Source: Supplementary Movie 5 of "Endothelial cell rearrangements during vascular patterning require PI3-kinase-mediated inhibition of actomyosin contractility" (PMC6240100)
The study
The authors ask how endothelial cells change position and remodel their contacts while blood vessels grow, and what the lipid kinase PI3Kα does in this. They use zebrafish embryos, mouse retinas and cultured endothelial cells, with a PI3Kα inhibitor (GDC-0326) or endothelial gene deletion.

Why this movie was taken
It is the control for a matching film of an inhibitor-treated embryo. It shows a live, anaesthetised Tg(UAS:EGFP-UCHD)ubs18; Tg(kdrl:mCherry-CAAX)s916 embryo without PI3Kα inhibitor (vehicle; the methods give DMSO, and say the inhibitor experiments used a p53 morpholino background). Red: endothelial cell membrane (mCherry-CAAX). Green: actin cytoskeleton (EGFP on the F-actin binding domain of utrophin). Single panel, lateral view of several intersegmental vessels, which sprout from the dorsal aorta. Confocal stacks every 15 min, starting around 30 hours post fertilization; the printed clock runs from 0.00 to 6.50 h. No scale bar is visible in the frames seen.

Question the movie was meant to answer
How do neighbouring vessel sprouts and their actin behave over these hours in an embryo with normal PI3K activity?

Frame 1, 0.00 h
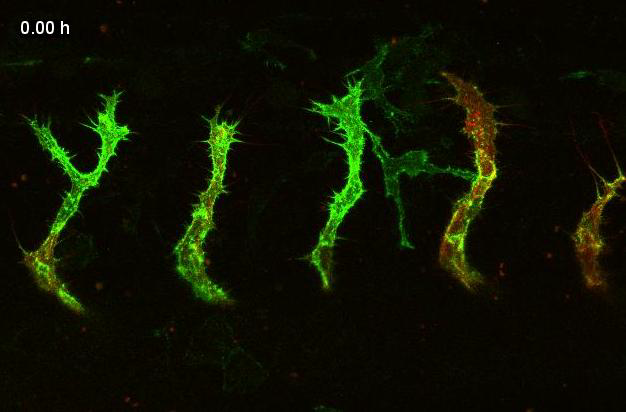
These are intersegmental vessels, sprouts of endothelial cells that climb from the dorsal aorta between the somites. In each, a leading tip cell probes its surroundings with actin-filled filopodia, while stalk cells behind it stay joined through junctions and elongate, divide or slide past one another to lengthen the sprout. From other zebrafish work, tip cells branch along the body axis near the dorsal neural tube and fuse with neighbours into the dorsal longitudinal anastomotic vessel. PI3Kα makes the membrane lipid PIP3, which can influence actin, contractility and junctions; here it is left active, setting the baseline for the inhibitor film.

The sprouts are well advanced but not yet joined. One has already split into two dorsal arms, each bristling with short filopodia, whereas its neighbours still end in single spiky tips and gaps separate them all. Utrophin-labelled F-actin outlines the cortex and protrusions along the stalks too, so the stalk surface is also active. The dorsal part of one sprout is rich in membrane mCherry but poor in the actin reporter, probably from mosaic UAS expression rather than scarce actin. The faint branched cell between two sprouts lacks obvious mCherry and is probably not endothelial, so its contact with a vessel should not be read as anastomosis.

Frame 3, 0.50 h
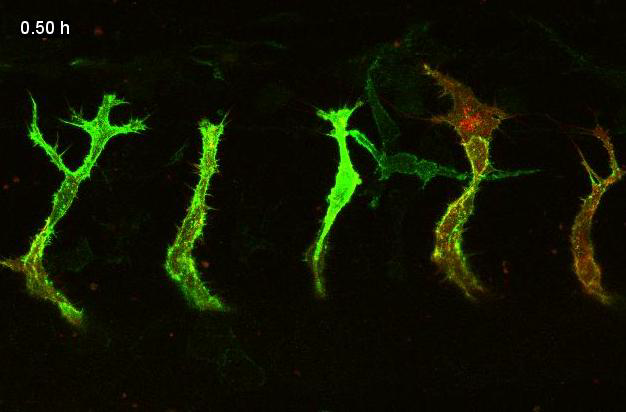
The tip cells are switching from climbing to spreading along the body axis, the step that prepares neighbours to meet. On the already forked sprout, one arm puts out actin-rich side branches in both directions while the other thins into a slender process. The mCherry-rich tip cell next to the faint branched cell widens at its top, and no gap has closed.

The sprout on the other side of that branched cell behaves differently. Over half an hour its tip and upper stalk lose most side filopodia and become smooth, and by 0.50 h the actin reporter is intense over a swollen body with a narrow neck, leaving only a small spiky tip. This is probably a cell rounding up to divide, which stiffens the actin cortex; local contraction is an alternative, and two daughters would decide it.

The faint cell withdraws its ventral process and extends another past the adjacent vessel without joining it, supporting a migrating non-endothelial cell.

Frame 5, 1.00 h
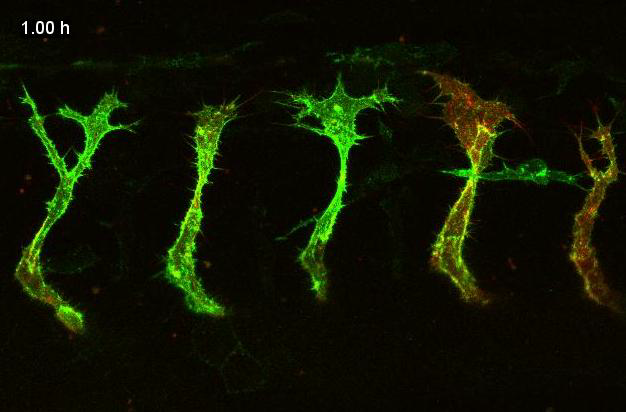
The sprout that had swollen re-spreads quickly. By 1.00 h its smooth, actin-dense bulge is gone, and the tip has flattened into a broad, filopodia-studded fan with arms reaching toward both neighbours, above a thin, actin-rich stalk. Recovery this fast fits exit from mitosis, with the cortex relaxing and protrusion restarting. The broad tip and lower stalk could be two daughters, but no cleavage or boundary between them is resolved, so a contraction that relaxed remains possible.

On the next sprout, the actin-outlined border beneath the mCherry-rich tip narrows and climbs into the tip region. The stalk cell is probably elongating along its partner as their shared junction lengthens, an early sign of rearrangement within the sprout.

The faint cell passes that sprout and crawls toward the following one, leaving the vessel intact. This strengthens the case for a migrating non-endothelial cell, perhaps a macrophage. Another tip also widens, but the sprouts remain separate.

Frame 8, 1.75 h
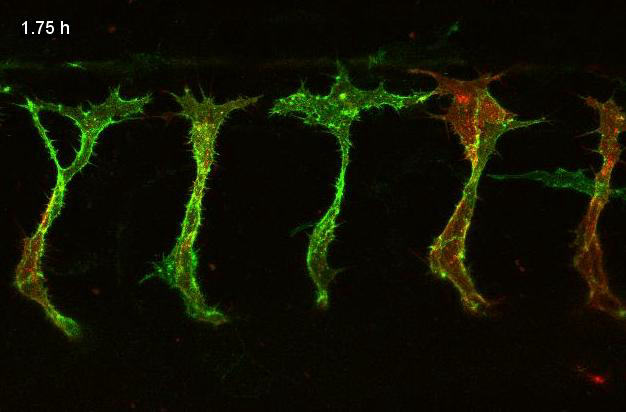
The forked sprout has very probably divided while keeping its branches. At 1.25 h its upper cell has lost most side filopodia and turned smooth and actin-dense, with a swelling below the fork. By 1.50 h a sharp constriction pinches that swelling into a part carrying both arms and a stalk part, and by 1.75 h both have regrown filopodia. Other zebrafish tip cells round up and pinch like this at cytokinesis (PMC4610218), which makes division more likely for the sprout that swelled earlier. The reporter dims in every vessel at once at 1.50 h, so that drop is not actin loss. One arm's side branch also reaches the other, closing a small loop within the sprout.

Neighbours make their first contacts. At 1.25 h a filopodium from the fan-shaped tip reaches the mCherry-rich tip, and by 1.50 h a broader arm has followed and stays in touch. Whether a junction has formed is unresolved. A thin filopodial link also spans most or all of the gap between the forked and second sprouts, but no cell body has followed it.

Beneath the mCherry-rich tip, the actin-outlined cell climbs further alongside it and sends out its own arm toward the next sprout. This supports neighbour rearrangement, with a follower moving into the leading region. The faint cell reaches across the next vessel without joining it.

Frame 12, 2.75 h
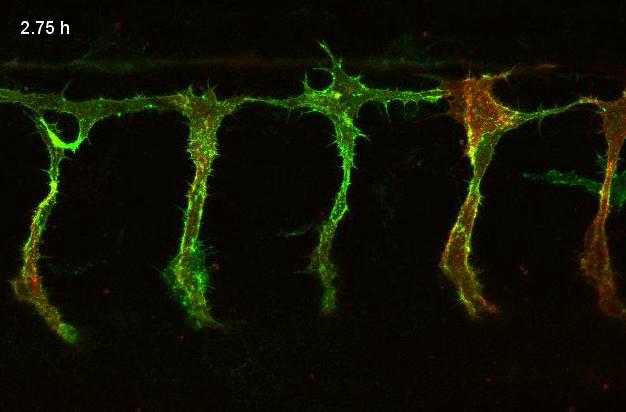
The sprouts are joining into the early dorsal longitudinal vessel, as tip cells turn from searching to building contacts. The forked sprout's arm reaches its neighbour by 2.00 h. A small actin-outlined ring at that meeting point by 2.25 h is probably a young junction, though no junction marker confirms it. Arms from the second sprout and the fan-shaped tip meet by 2.50 h and form a thin bridge by 2.75 h. The follower cell beside the mCherry-rich tip meets the next sprout, so the follower, not the original tip, appears to make that link. All visible neighbours now touch, but open lumens are not shown.

The forked sprout's internal loop shrinks to less than half its 1.75 h area. One arm becomes smooth and actin-dense, then shortens into a bright crescent along the loop's ventral rim by 2.50 h, while the other arm's base thins and the fork rises dorsally. Probably actomyosin contraction is shortening this arm and drawing the stalk toward the new vessel; a thin tether persists along the arm's path. Passive stretch alone would not readily explain such concentrated F-actin.

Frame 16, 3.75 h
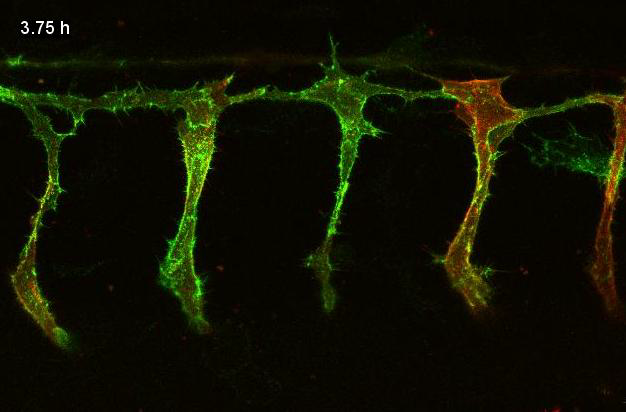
The endothelial cells are reshaping the new connections: one route through the forked sprout thickens while the other thins, and both persist. By 3.00 h the route that had thinned to a tether is again a broad connection to the dorsal vessel, probably as the stalk cell spreads along it. The actin-dense crescent gathers beneath the other arm, then thins by 3.75 h to a fine, filopodia-bearing strand. Contraction that relaxes after drawing in the cell edge could explain this. The loop's opening stays about the same size from 3.00 to 3.75 h and the strand still closes it, so whether the strand will be shed or the arms will merge is undecided.

The second sprout pushes an arm along its bridge to the third, lengthening their apparent overlap, and the third's lower stalk narrows. The mCherry-rich cell extends ventrally beside its follower, consistent with cells sliding along a longer shared border. No junction marker or lumen confirms tube maturation.

The faint cell turns back across the vessel and branches, still without joining it.

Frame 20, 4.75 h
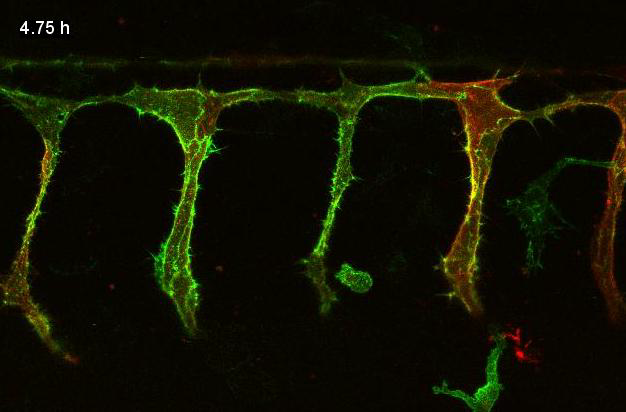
The endothelial cells are now remodelling established connections. In the forked sprout, the gap between the arms, little changed until 4.00 h, shrinks quickly and is almost gone by 4.50 h, leaving one broad triangular connection to the dorsal vessel. The arms merge as the cells spread together, rather than one being shed. Beneath them, an mCherry-rich stalk cell extends up the stalk and reaches the base of the triangle by 4.75 h, probably sliding along the actin-richer cell.

In the second sprout, a dorsal cell and a lower stalk cell end in separate curved actin borders at 4.00 h, with mCherry-rich membrane between. The borders then converge, and by 4.50 h near-parallel actin lines run far down the stalk, persisting at 4.75 h. These are probably elongating junctions as cells slide from end-to-end to side-by-side, which in the zebrafish dorsal vessel converts unicellular segments into multicellular tubes (PMC6119192); folds or a lumen edge are alternatives without a junction marker.

The third sprout lags: its thin, actin-rich stalk still meets a dimmer basal cell at a narrow neck. Its arm thickens along the bridge to the mCherry-rich neighbour. Compact actin-bright cells arrive near the stalk bases from 4.25 h, separate from the vessels.

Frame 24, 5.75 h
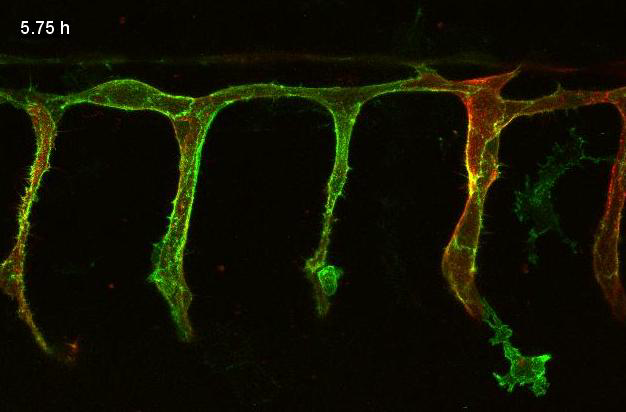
The endothelial cells are shifting places at the branch points, so the dorsal vessel and its stalks are reshaped without losing their connections. In the forked sprout, the mCherry-rich cell climbs from the base of the triangle to the branch point by 5.75 h, while the actin-rich cell that had filled this region is confined to one side and the dorsal vessel. A follower is therefore replacing the leader in the stalk. The second sprout does the same: its actin-rich dorsal cell leaves the stalk top and spreads along the bridge toward the first sprout, becoming a smooth spindle by 5.25 h, as its border with the mCherry-richer follower climbs from the stalk neck to the branch point. Long actin lines persist below, supporting side-by-side contact.

Filopodia become sparse along the dorsal vessel but remain on the stalks, consistent with contacts replacing exploration. In the mCherry-rich sprout, a transverse actin border in the lower stalk, where similar borders were seen in the first two hours, is clear again from 5.25 h and is perhaps a cell junction. The bulge below it is no wider than it was at 1.75 h, so lumen expansion is not shown.

The actin-bright cells change shape completely between frames 15 min apart and touch the stalk bases. One wraps around a granular mCherry-positive body at 5.00 h, then separates from most of it. They are probably migrating leukocytes, perhaps phagocytes, rather than new endothelial branches.

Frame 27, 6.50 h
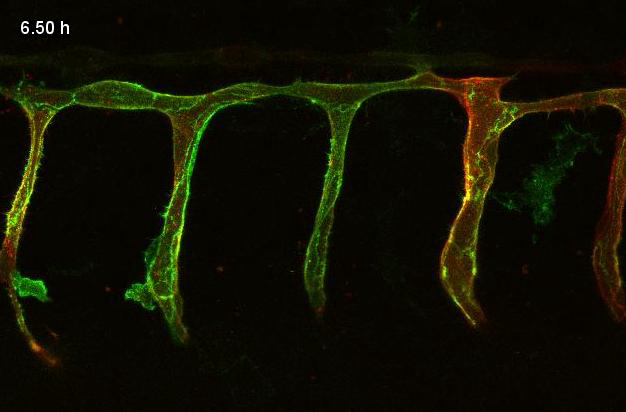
The lagging third sprout catches up: its endothelial cells turn a thin stalk into an even, continuous one while the dorsal connections hold. The neck above its base persists at 6.00 h and smooths into a thin taper by 6.25 h. By 6.50 h the stalk is about half as wide again as at 6.00 h, with long, near-parallel actin lines through its lower part. The stalk and basal cells have probably slid past each other and lengthened their shared junction, as proposed for the second sprout. Lumen inflation could also widen the stalk, but no lumen marker shows it.

In the forked sprout, the mCherry-rich follower now fills the upper stalk, crossed by long actin lines, and an actin border separates it from the dorsal vessel by 6.50 h. In the second sprout, the long actin lines remain clear, and an oval actin border forms near its base by 6.25 h, perhaps a junction around a small contact. The mCherry-rich sprout's actin border stays winding in the upper stalk, suggesting continued contact remodelling, and its lower bulge widens only slightly. Filopodia thin out on the third and mCherry-rich stalks.

The actin-bright cells leave the third and mCherry-rich stalk bases by 6.25 h, bleb and travel between vessels. At 6.50 h two lie against the forked and second stalks, strengthening the leukocyte reading.

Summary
Intersegmental vessels grow as actin-driven tip cells explore while followers stay attached and rearrange behind them. At 0.00 h the separate sprouts bristled with filopodia. Two probable divisions followed: the third sprout swelled by 0.50 h and re-spread by 1.00 h, and the forked sprout constricted near 1.50 h. Tip cells then spread along the body axis. Filopodia first bridged a gap at 1.25 h, an arm followed by 1.50 h, and all visible neighbours were linked by 2.75 h, forming the early dorsal longitudinal vessel; in the mCherry-rich sprout the follower appeared to make one link.

Remodelling then replaced exploration. The forked sprout's two arms merged into one connection by about 4.50 h, and an mCherry-rich follower climbed its stalk to the branch point by 5.75 h. In the second sprout, separate actin borders became long, near-parallel lines between 4.00 and 4.50 h, and its dorsal cell moved onto the bridge by 5.25 h as a follower probably filled the stalk. The third stalk lost its neck and re-widened between 6.00 and 6.50 h. By 6.50 h a smooth, continuous dorsal vessel joined unbroken stalks, with filopodia scarce dorsally. Open lumens were not shown.

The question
In this control embryo, neighbouring sprouts join within about three hours, then their endothelial cells keep exchanging positions and lengthening shared borders, and no established link is seen to break. F-actin shifts from filopodia (0.00 and 1.00 h) to bridges and a contractile-looking crescent (2.75 h), then to smooth edges and long border-like lines (4.75 and 6.50 h).

The movie answers the question partly. Contact, spreading and loss of dorsal filopodia are clear. Cell sliding is well supported, best where an mCherry-rich follower visibly climbs the forked stalk, but it is inferred elsewhere, because actin can mark folds or lumen edges as well as junctions. Frames 15 min apart miss junction-based lamellipodia, which cycle in about 6 min (PMC6119192). In the paper's inhibitor film, one pair of tips touches by 1.75 h and has parted by 2.25 h, a loss not seen here. One embryo of each kind cannot show which steps need PI3Kα; that requires replicates.

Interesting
First, the forked sprout made and erased a loop within itself, with an F-actin crescent beneath it from about 2.50 h. The opening shrank until about 3.00 h, paused, then closed between 4.00 and 4.50 h, after the crescent had faded. Actomyosin tension may explain the first phase and cell spreading the second. The closure is clear, the causes a guess. A myosin reporter, a junction marker and laser cutting of the crescent would test them.

Second, cells at the sprout tips probably divided while leading, and the forked one kept both arms. This could supply a tip and a stalk daughter without halting growth. I am fairly confident for the forked sprout, whose rounding and pinching match tip-cell division in other zebrafish work (PMC4610218), less so for the third, where contraction remains possible. A nuclear histone reporter would decide it.

Third, actin-bright cells lacking obvious membrane mCherry touched stalks, two lying against stalks at 6.50 h, and one wrapped around a granular mCherry-positive body at 5.00 h. They are probably leukocytes, perhaps phagocytes; whether they influence remodelling is unknown. In other zebrafish work, macrophage ablation left intersegmental vessels intact but affected later dorsal plexus sprouting (PMC5493593). A macrophage reporter would identify them, and macrophage depletion would test their effect.

